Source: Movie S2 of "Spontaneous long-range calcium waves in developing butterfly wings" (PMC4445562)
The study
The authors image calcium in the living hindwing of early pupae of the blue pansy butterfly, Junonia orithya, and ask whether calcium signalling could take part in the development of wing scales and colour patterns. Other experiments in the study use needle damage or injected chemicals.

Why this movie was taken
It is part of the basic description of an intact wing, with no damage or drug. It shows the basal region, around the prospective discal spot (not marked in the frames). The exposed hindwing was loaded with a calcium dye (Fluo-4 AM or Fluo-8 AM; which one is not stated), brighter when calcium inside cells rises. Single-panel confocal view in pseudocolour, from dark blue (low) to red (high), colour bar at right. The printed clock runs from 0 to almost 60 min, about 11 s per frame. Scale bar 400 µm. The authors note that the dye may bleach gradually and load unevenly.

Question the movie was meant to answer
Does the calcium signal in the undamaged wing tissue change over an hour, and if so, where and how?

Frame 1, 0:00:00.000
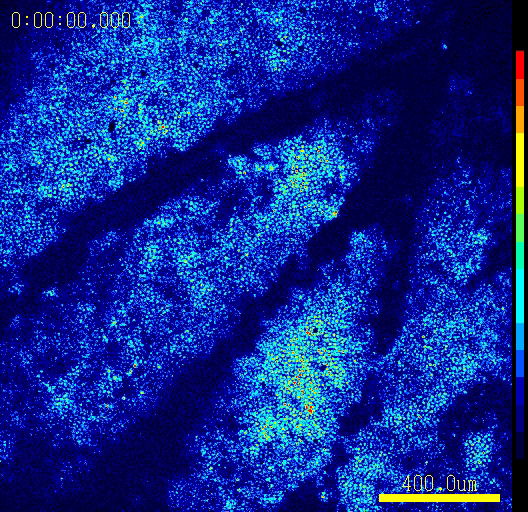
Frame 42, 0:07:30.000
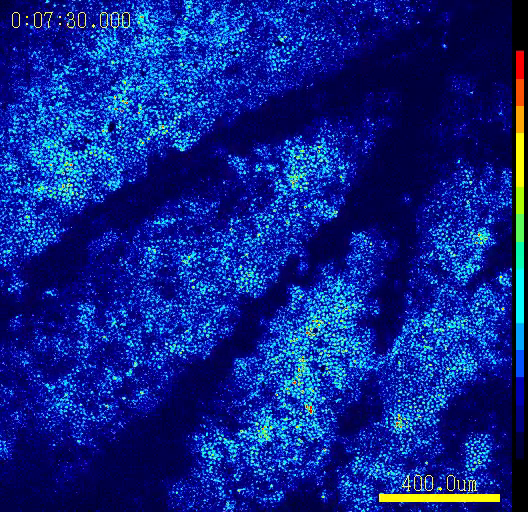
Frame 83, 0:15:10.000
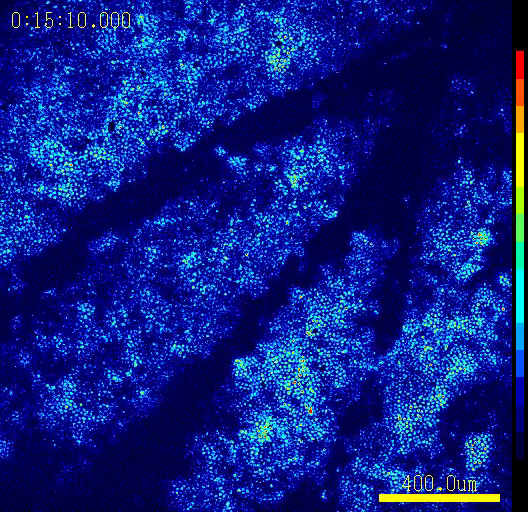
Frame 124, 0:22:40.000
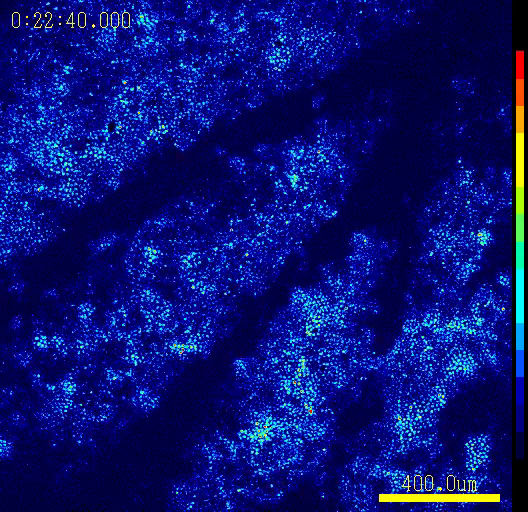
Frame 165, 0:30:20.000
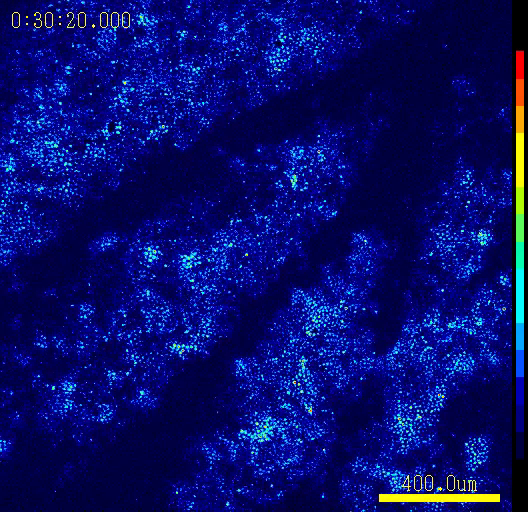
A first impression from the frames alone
Spontaneous calcium wave about 0.9 mm long in an undamaged wing. Seen: cells rise in spatial order from about 5:00 to 10:45 along one compartment, with no wound or drug, and recover in roughly the same order. A small terminal cluster responds most. Bleaching and uneven loading cannot produce a moving rise. Inference: cells recruit their neighbours. The dye cannot separate store release from calcium entry. A millimetre-scale spontaneous signal could in principle carry positional or timing information.

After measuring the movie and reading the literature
Known slow calcium wave in intact butterfly wing
In an unwounded butterfly pupal wing, a rise in the calcium signal really does move slowly along one wing compartment, but this kind of wave is the main discovery of the paper the movie comes from.

The question was whether a calcium rise really travels along the upper compartment of an undamaged pupal hindwing, and whether that is news. What follows concerns one event in one wing.

First, what came out against the claim. The near half millimetre did not brighten in order: 87 of 104 responding tiles there rose within the same eight frames, and the weak order among them runs up and to the left, not along the claimed route. Recovery in the same order is weak. The route is not stereotyped: only 1 of 3 later windows repeats the order. An early patch-based method found no order at all, because it picked the wrong events at several sites.

What survives is a real moving rise. Comparing each moment with ten frames earlier, a bright patch appears far left near frame 30 and later brightening lies progressively closer to the vein junction. Onsets shift from frames 27-34 in the near half to 35-50 for 34 of 47 and 21 of 25 tiles in the next two stretches, and 51-62 for 7 of 8 tiles at the end. The resolved front travels about 500-650 um at about 2.5 um/s. The end patch responds most: 6 of 8 tiles exceed 25%, against 11 of 205 elsewhere. Drift is negligible, the vein stays flat and no frames repeat; a slight focus change at the end patch is not strictly excluded. As a positive control, the detector recovers the published wave in Movie S4. Movies S1 and S3 show locally coordinated rises, but their direction was not measured.

Cause and mechanism are untested here. Recruitment of neighbours is an inference. The paper shows oscillations lost after thapsigargin and not after solvent, and says that octanol, a gap-junction blocker, had no effect (data not shown), so the coupling is open.

It is not new. The source paper announces spontaneous long-range calcium waves, gives 1-10 um/s, about 1 mm and 5-10 min intervals in 61 basal-region individuals, and labels this very movie so. Figure 2f plots distances up to nearly 1 mm; Figure 7 names travelling and synchronous patterns. This single wave is apparently not plotted. Slow waves are also known from fly wing discs.

Verdict: a genuine wave, ordinary for this tissue and already the source paper's main claim; the first reader overstated a single 0.9 mm ordered sweep and its ordered recovery.

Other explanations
These overlap and are not meant to add to one.
1. More than one event read as one path (about 30%). For: synchronous first half, weak opposite order inside it, step to f36-37 at 600-700 um. Against: onset continues in order beyond 500 um.
2. Phase wave among graded, uncoupled oscillators (about 12%). For: patches peak repeatedly and the near half is synchronous. Against: later windows give rho -0.06, -0.22, +0.59, which a fixed phase gradient does not predict; changing phases are not excluded.
3. Effect of surgery rather than truly spontaneous (about 10%). For: the forewing was lifted; fly discs wave under mechanical stress. Against: no wound in view; waves also in displaced floating wings, though these were operated too.
4. Focus, movement or fluid (about 4%). For: end-patch contrast rises. Against: shifts at most 0.05 px, flat vein.
5. Bleaching, loading or display (about 1%). Bleaching explains the overall fall (index 2.8 to 1.4), not ordered rises.

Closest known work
PMC4445562 (opened, source): same species, region and phenomenon, same speed and distance; does not single out this wave. PMC11856899 (opened in passages): same species, wound-site calcium oscillations at 5-7 min intervals spreading a few hundred um; wound-induced. PMC4980486 (opened in passages): fly wing discs, slow long-range waves under mechanical stress or in culture, needing IP3 receptor, SERCA and Inx2; other insect and stage. PMC5317010 (opened in passages): fly imaginal discs, waves, oscillations and spikes in a coupled sheet. PMC8601605 (abstract in search only): model of fly wing-disc calcium patterns. Left as new beyond the source: only the description of this one event (synchronous half, then front, strong end patch).

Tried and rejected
Single-cell maximum-slope onsets were noisy (rho 0.36 over all 387 cells). A patch method with a line baseline picked wrong events at several left patches and gave rho 0.11; replaced by the largest-run-up method. One straight kymograph mixed overlapping events. A stereotyped repeat of the route: 1 of 3 later windows agrees, so rejected. The peak detector flagged one peak in the dark vein and one in another dark-band control, so isolated 5% peaks are not interpreted.

